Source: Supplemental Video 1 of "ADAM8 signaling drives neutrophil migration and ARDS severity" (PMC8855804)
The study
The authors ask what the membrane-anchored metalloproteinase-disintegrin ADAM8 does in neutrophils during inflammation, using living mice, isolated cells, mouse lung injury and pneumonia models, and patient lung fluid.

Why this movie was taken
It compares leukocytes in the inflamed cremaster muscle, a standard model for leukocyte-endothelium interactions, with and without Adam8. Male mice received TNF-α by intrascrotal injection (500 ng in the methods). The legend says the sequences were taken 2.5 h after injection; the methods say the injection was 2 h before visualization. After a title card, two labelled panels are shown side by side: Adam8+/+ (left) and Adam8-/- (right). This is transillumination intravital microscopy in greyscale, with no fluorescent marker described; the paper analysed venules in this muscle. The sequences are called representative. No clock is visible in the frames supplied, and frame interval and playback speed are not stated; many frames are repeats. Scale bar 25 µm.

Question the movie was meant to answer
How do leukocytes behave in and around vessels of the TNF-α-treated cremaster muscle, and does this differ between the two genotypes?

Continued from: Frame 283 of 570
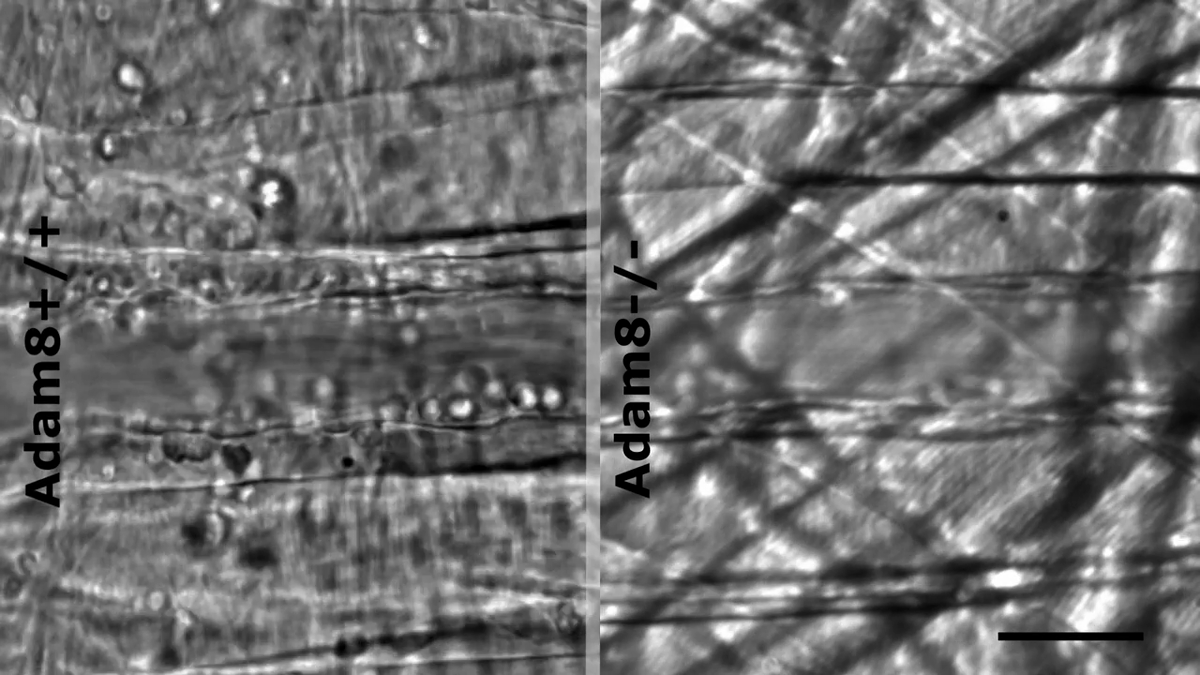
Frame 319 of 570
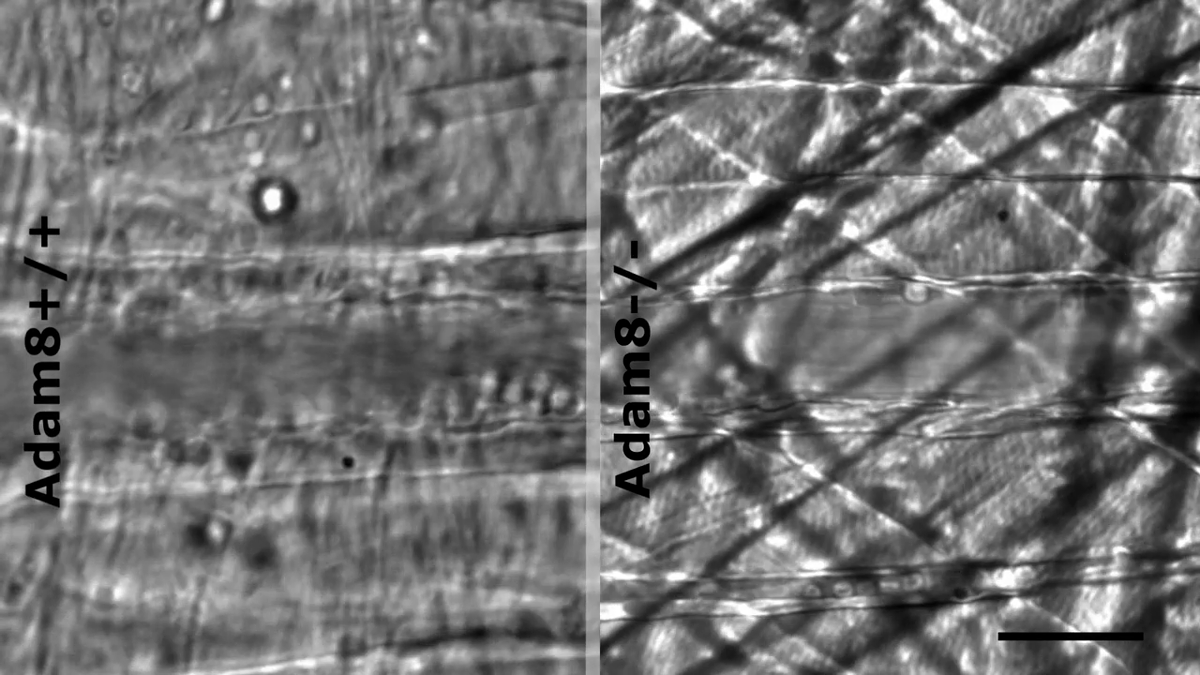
The Adam8+/+ venule keeps its leukocytes bound, but the group at the end of the row is not completely fixed. Once focus settles, four cells drift the same way along the wall by unequal amounts, about 1 to 3 µm, and the two rearmost close up slightly, while the bright round cell in the muscle stays put. Some cells probably creep, either by integrin-dependent crawling or by very slow rolling as bonds turn over. Cells lying inward of the wall may hold on to neighbours and have fewer endothelial bonds. The fading of the rest of the row is defocus, not detachment.

In the Adam8-/- venule, rolling continues along both walls. Two bright cells on one wall each move more than 10 µm before the first passes out beneath a muscle fibre, and the cells released from slow contact earlier leave the field downstream. At the opposite wall a leukocyte probably travels about 10 µm, although close neighbours make its identity less certain. The lumen empties of clear cells late in the interval, and no dense row forms. I see no crossing in either vessel.

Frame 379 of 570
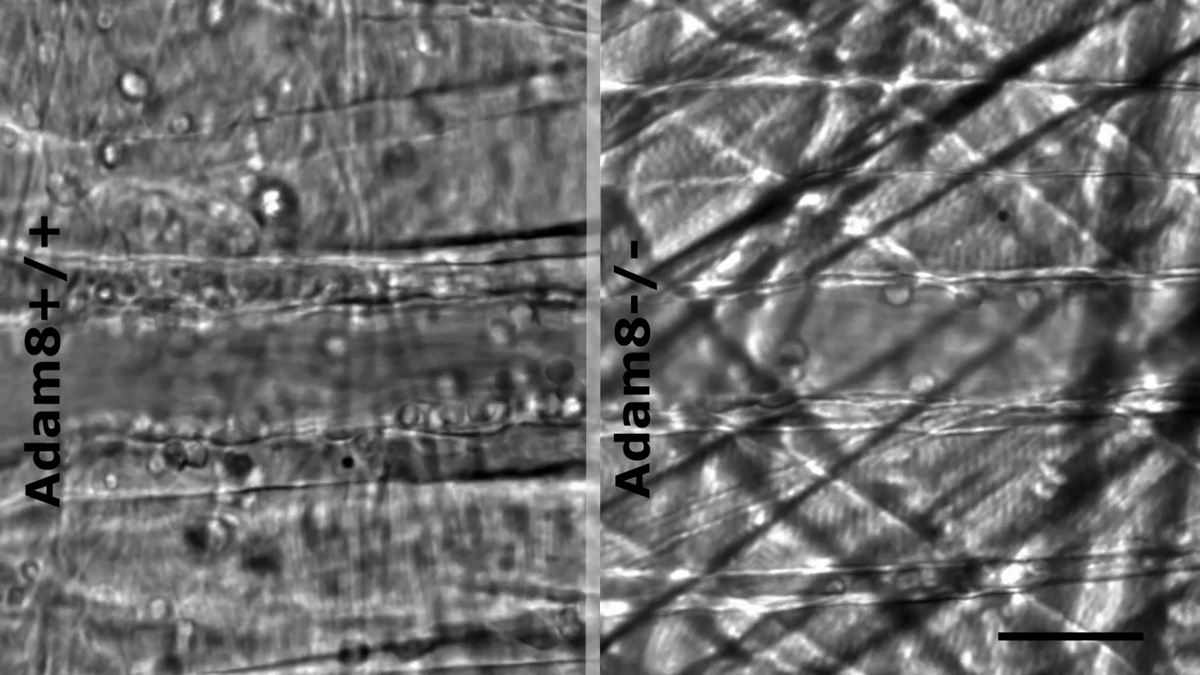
The Adam8+/+ venule still holds a dense set of leukocytes, but turnover within it cannot be excluded. Several cells at the end of the row first creep about 3 to 5 µm farther the same way while the surrounding tissue stays put, which supports slow crawling or rolling. Focus then changes repeatedly. When the wall sharpens again it is still lined with rounded cells, so the row has persisted, though I cannot match each cell. The space between the lumen's edge and the outer boundary is clearly crowded along both walls. This fits leukocytes delayed by pericytes and basement membrane after passing the endothelium, but the focal plane reveals them, and I see none crossing.

In the Adam8-/- venule, a bright cell runs about 9 µm along one wall within some 15 frames before its outline fades, while cells at the opposite wall edge along more slowly, by about 5 µm or more. At the end, two cells sit on the first wall, one at the opposite wall and one over the lumen. Contact therefore continues without ADAM8, although refocusing may have revealed some cells, and adherent cells remain sparse.

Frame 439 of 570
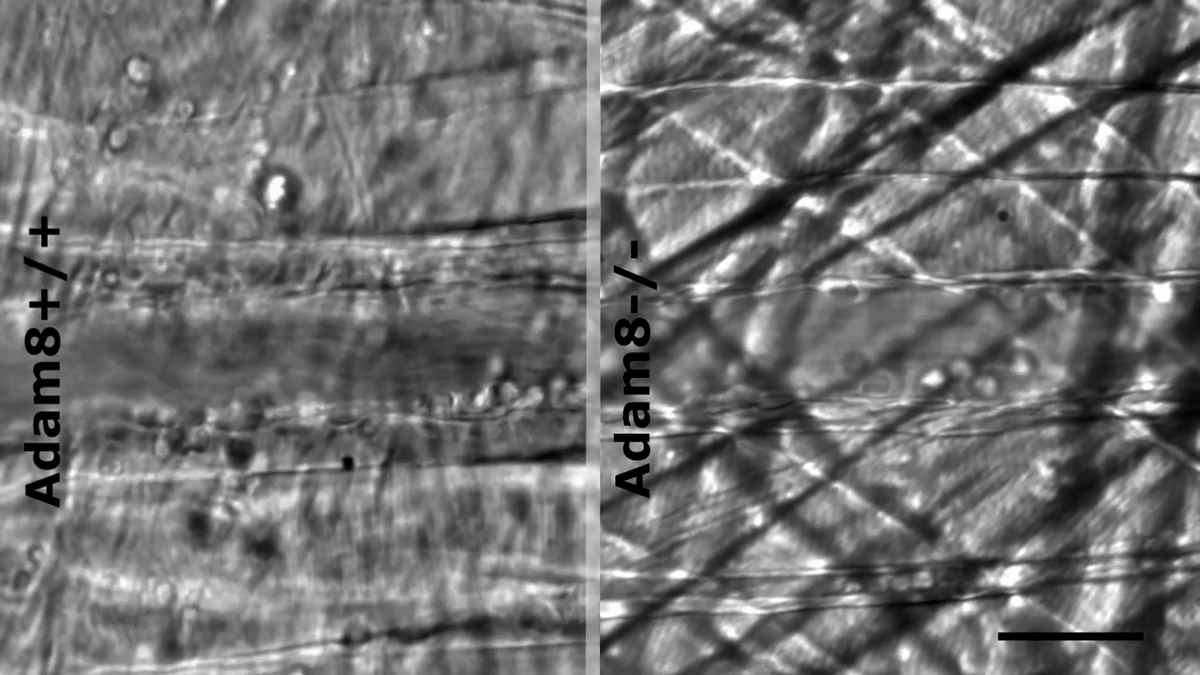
The Adam8-/- venule gathers a small local group of leukocytes because faster cells catch up with a slower one. One cell on the wall slows and moves only about 9 to 10 µm over the interval, while two or three others come from some 25 µm upstream and slow on reaching it, so that about four lie close together. Their spacing keeps changing while the muscle stays put. They probably slow on the same stretch of activated endothelium; attached cells may also help catch others. A cell at the opposite wall meanwhile travels more than 15 µm. Capture and some clustering therefore occur without ADAM8, but the group is made of moving cells.

The Adam8+/+ venule stays far more heavily lined, but its row rearranges. A bright cell near the end barely moves until about two-fifths of the way through the interval, then slides at least 3 to 4 µm, and one lying inward of the row advances about 8 µm steadily, beside neighbours that hold position. Slow rolling or crawling therefore coexists with arrest, though exchange between close neighbours is possible. A cluster over the lumen persists until the last refocus. I see no crossing in either vessel.

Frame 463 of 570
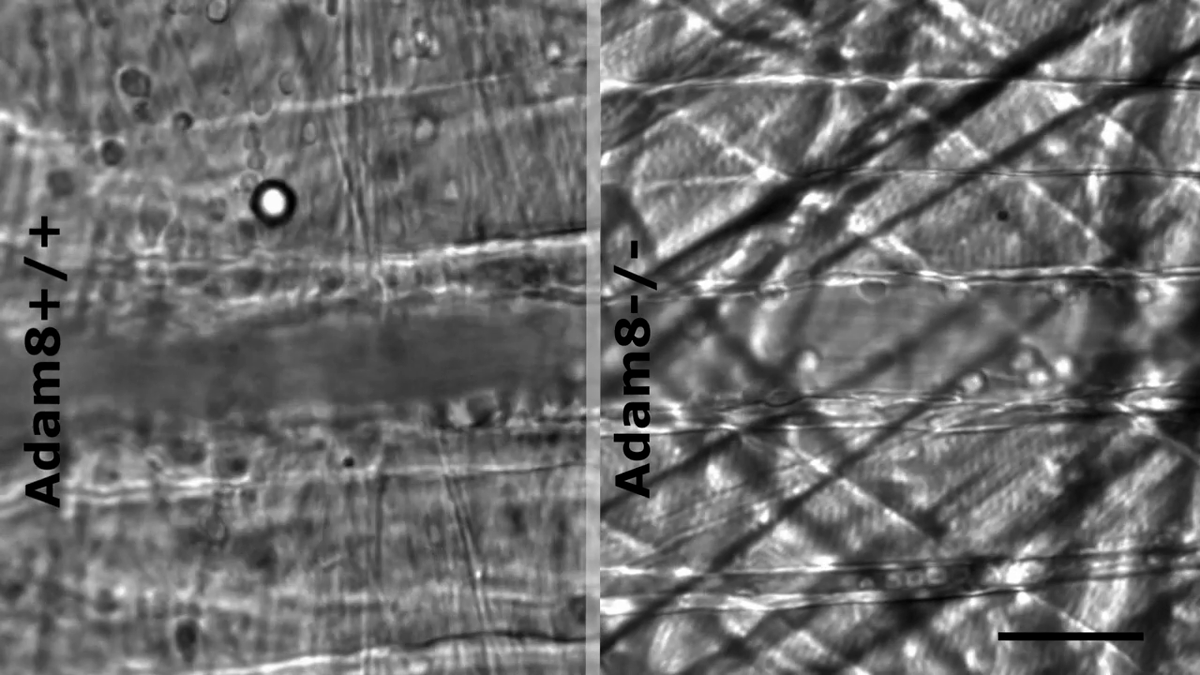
The Adam8+/+ venule shows mostly firm arrest along its row. Several cells at the end stay within about 1 µm through most of the interval, as integrin bonds holding against flow would do, while one lying inward of them creeps about 2 µm. Cells touching the endothelium thus appear more firmly held than those farther into the lumen, which may have fewer bonds. The pointed dark cell just outside the lumen keeps its place while it can be seen, so if it is an emigrated neutrophil it is paused there. The late loss of the row's outlines is defocus, not detachment.

In the Adam8-/- venule, the small cluster is mobile. Its cells advance about 5 to 8 µm along the wall as a loose file with roughly similar spacing while the muscle stays put, favouring slow rolling over arrest. Another bright cell comes in from upstream over the lumen, emerging from beneath a muscle fibre, so it was already in contact or close to the wall before it became clear. I see no crossing in either vessel.

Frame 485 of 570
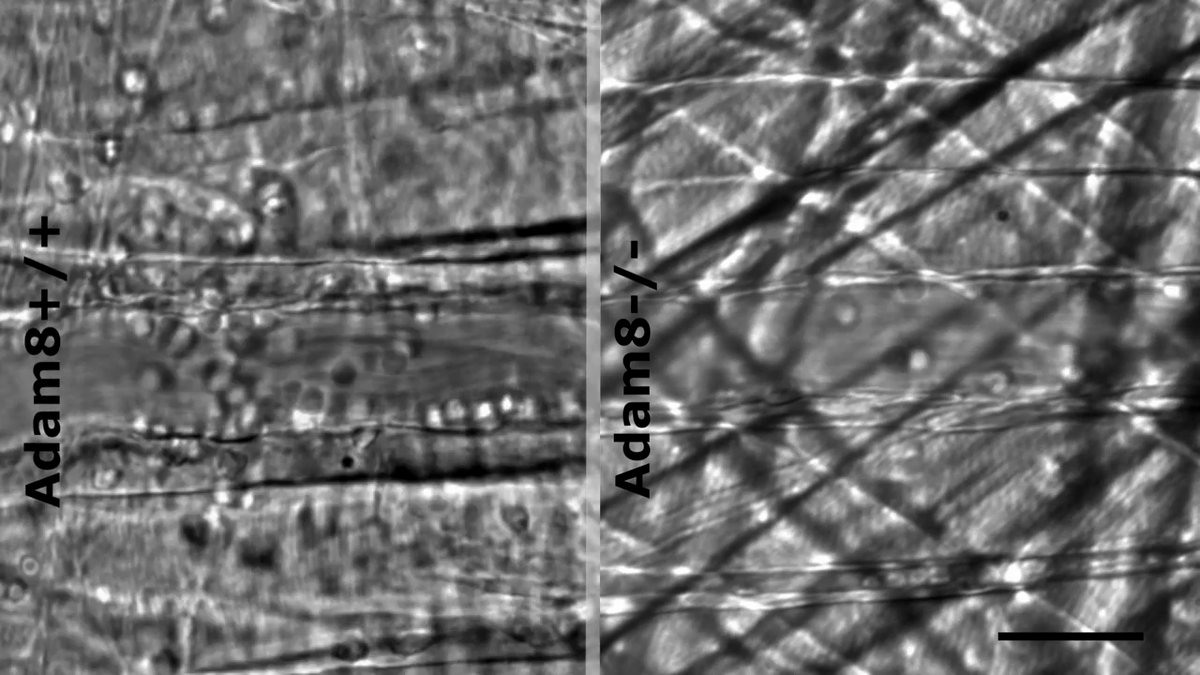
The Adam8-/- venule does not retain its small cluster: the file rolls on by about 4 to 6 µm, and its leading cells pass under a dark muscle fibre while the rear one still follows in view. They thin out by moving downstream, with no sudden release, as expected if selectin bonds turn over before integrins secure arrest. The cell trailing behind them travels nearly 20 µm the same way, and another round cell comes into view over the lumen and shifts at least 4 µm. Contact therefore continues without ADAM8, and what seems weak here is lasting arrest.

The Adam8+/+ venule still holds its row. When focus returns, about five cells at its end keep their spacing within roughly 1 µm, and many more appear across the lumen, again fitting adhesion to several faces of the vessel. Outside the lumen, the pointed dark cell lies where it did before. A separate small dark spot nearby keeps its place in the field when the tissue shifts, so it is probably dust and not a cell. I see no crossing.

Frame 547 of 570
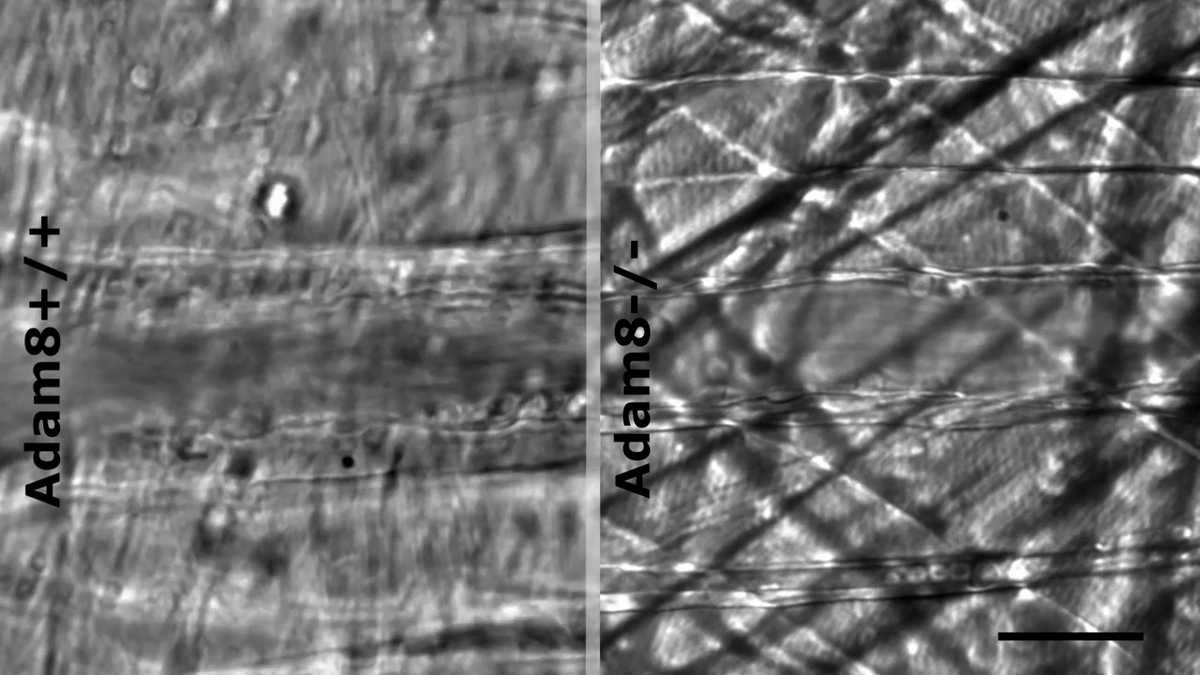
The Adam8-/- venule still binds leukocytes but keeps few in place. The cell that trailed the file moves on by about 20 µm in one direction, the rear cell of the file follows it out beneath the dark fibre after more than 10 µm, and another probably crosses most of the visible lumen at several times their speed. At the opposite wall, a leukocyte rolls about 15 to 20 µm and then slows, shifting only about 2 µm late in the interval, with a second close behind it. Some leukocytes therefore slow greatly without ADAM8, and here the slowing follows rolling rather than first contact.

The Adam8+/+ venule remains heavily lined. Cells at the end of its row stay within about 1 µm early on and remain crowded there despite refocusing. Over the lumen, several cells creep about 3 µm and one about 6 µm while the muscle stays put, probably by slow rolling or crawling on the upper or lower endothelium. The final emptying of the lumen is defocus, not detachment.

Together, the two vessels suggest that capture and rolling continue without ADAM8 while stable accumulation is weaker. Differences in flow or leukocyte count remain possible explanations, and I see no crossing.

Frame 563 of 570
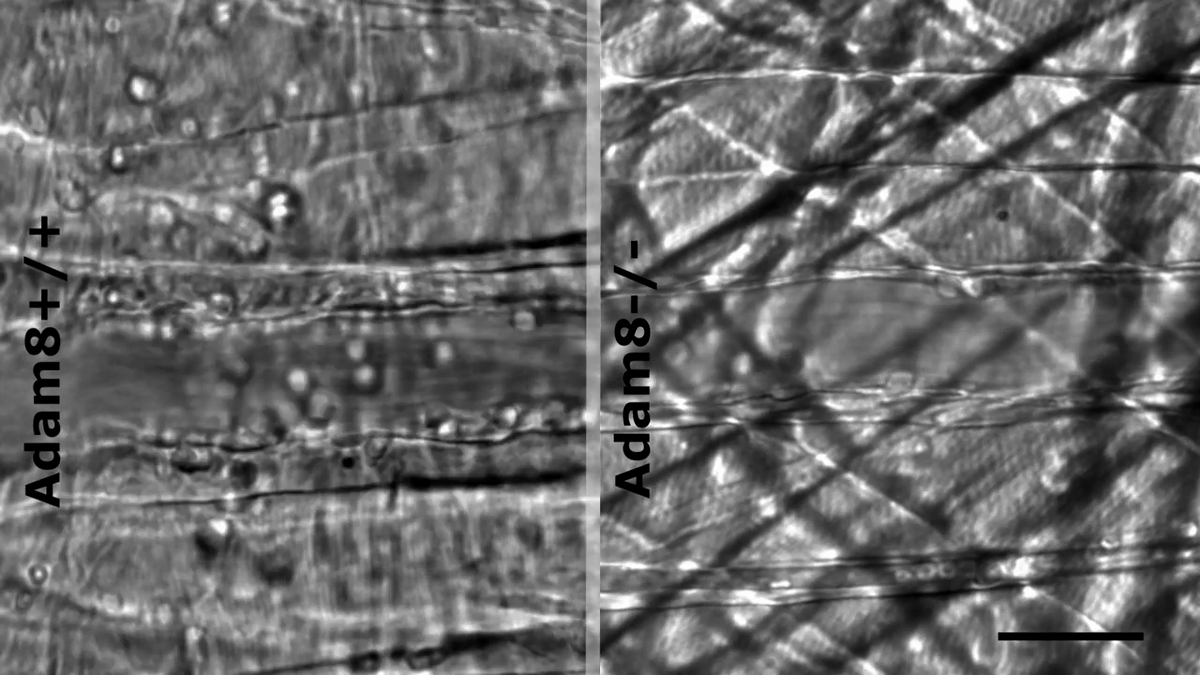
The Adam8+/+ venule keeps its leukocytes bound to the end. As focus returns, faint blurs over the lumen sharpen into about five round cells. Those that can be followed stay within about 1 µm while blood smears past, again fitting integrin-held adhesion on the upper or lower endothelium rather than new capture. The row along one wall also persists, although one ring-like cell seems to creep about 2 µm beside its neighbours, so arrest is not absolute. Round cells in the muscle reappear through focus, not exit.

In the Adam8-/- venule, a leukocyte at one wall advances steadily by about 3 to 4 µm. At the opposite wall, one moves about 3 µm the same way and closes on another that shifts only about 1.5 µm. All three remain bound and slow, but none is fixed and they form no dense row. This again fits binding with weak arrest, though one vessel per genotype cannot assign the cause. I see no crossing in either vessel.

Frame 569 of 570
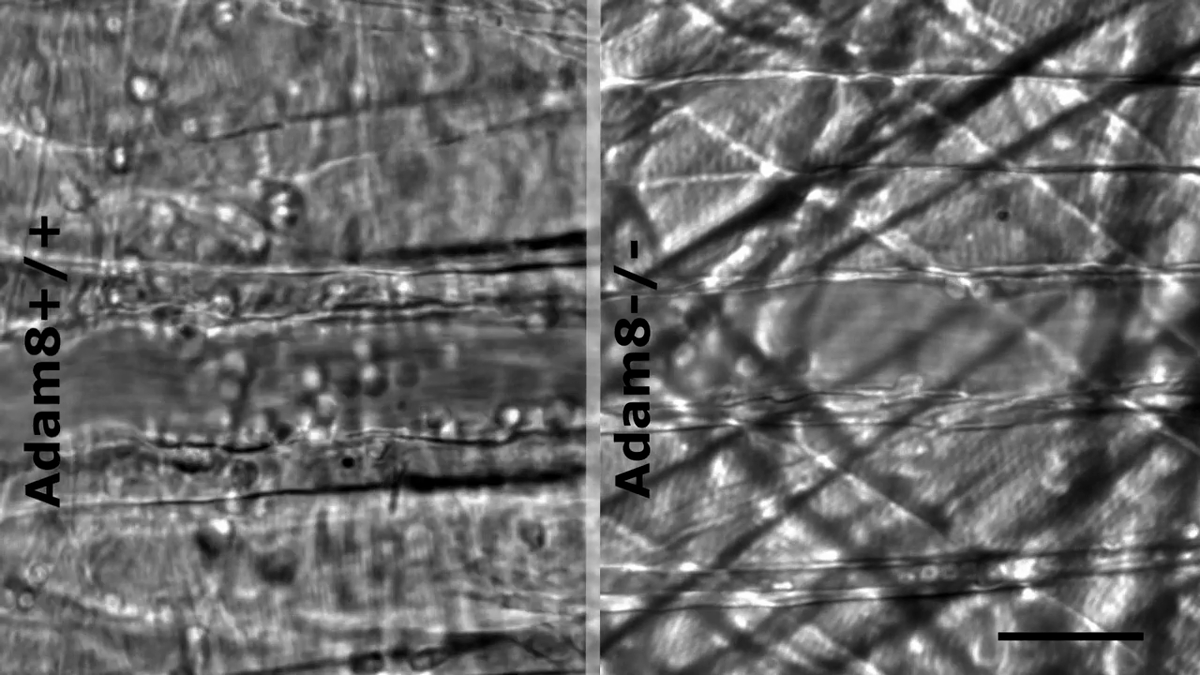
The Adam8+/+ venule ends with leukocytes held to different degrees. Cells along one wall stay within about 0.5 µm, as in firm integrin-mediated arrest. Over the lumen, however, several cells move together along the vessel by about 1 µm and a neighbour by about 2 µm, continuing after focus settles while the nearby tissue stays put. These cells probably creep by crawling or very slow rolling, so "adherent" here includes slowly moving cells. The extra dark, round cells over the lumen emerge through refocusing, not new capture.

In the Adam8-/- venule, the cell at one wall advances perhaps 1 to 2 µm and the one at the opposite wall hardly moves, so both remain bound, but no dense row forms.

Overall, leukocytes bind in both animals, and the clearest difference is how many accumulate. That fits weaker adhesion without ADAM8, but one vessel each, with unknown flow and leukocyte counts, cannot prove it. I saw no crossing, so effects on exit remain untested here.

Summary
TNF-α activates venular endothelium. From other work, circulating neutrophils then roll on selectins, arrest through β2 integrins and migrate into tissue. The movie shows this about 2 to 2.5 h after injection; with no clock, times are frame numbers. From frame 121 the Adam8+/+ venule was heavily lined. Many cells against its wall held position while blood streamed past, and others probably adhered to the upper or lower vessel face (185, 247, 563). Beside these, cells lying inward of the row or over the lumen crept or rolled slowly, all in one direction (121–169, 227–247, 379–439, 485–547). The row's apparent losses and returns followed focus.

The Adam8-/- venule bound fewer leukocytes, and nearly all that could be followed travelled along it in one direction, often stop-and-go. The slowest moved about 7 µm from frame 121 to 256, then slid away rapidly (263–301). A small group formed as faster cells caught a slower one (379–439), then rolled on (439–485). Others slowed greatly near the end but still crept (547–569). Rounded cells outside the Adam8+/+ lumen stayed in place throughout, and I saw none crossing either vessel wall.

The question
The movie answers partly. Leukocytes bind and roll slowly in both genotypes. The difference is a dense population of arrested cells in the Adam8+/+ venule (frames 145, 283, 463, 569) that is absent from the Adam8-/- venule, where sparse cells keep moving (203–319, 439–569). More rounded cells also lie outside the Adam8+/+ venule (185, 283, 569). This fits a weaker step from rolling to lasting arrest, and perhaps less emigration, without ADAM8. One vessel per genotype, repeated refocusing, overlying muscle fibres, and unknown flow, leukocyte counts and frame interval prevent a firm conclusion or true rolling speeds. Distances also assume the one scale bar applies to both panels.

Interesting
1. Rounded and irregular cells crowd the space between the Adam8+/+ lumen and an outer boundary and do not move (185, 283, 569). They could be neutrophils delayed by pericytes and basement membrane, or resident cells such as mast cells. I am fairly sure they are stationary, but unsure of identity. Confocal imaging with Ly6G, endothelial, pericyte and laminin labels would test this.

2. Adam8-/- leukocytes move in stop-and-go fashion: one covered about 30 µm after a long slow phase (203–283), and others gathered and then travelled as a file (379–485). Selectin bonds may turn over without full integrin arrest. ADAM8 can shed L-selectin and PSGL-1, and its loss is reported to raise both on the cell surface (PMC5601942), which could favour rolling; the movie does not report either molecule. I am sure of the movement, less of the mechanism. Timed tracking with selectin or LFA-1/Mac-1 blockade would help; mixed bone-marrow chimeras would show whether neutrophil ADAM8 matters under identical flow.

3. In a narrow vessel-like channel beside the Adam8-/- venule, box-like cells advance slowly in single file, about 7 µm over frames 343–505, in the same direction as the cells in the venule. They could be red cells or leukocytes squeezed through a capillary with very slow flow, though not fully stalled. I am fairly confident of the movement, not of the cell type. Fluorescent plasma and labelled blood cells would identify them and show the local flow.

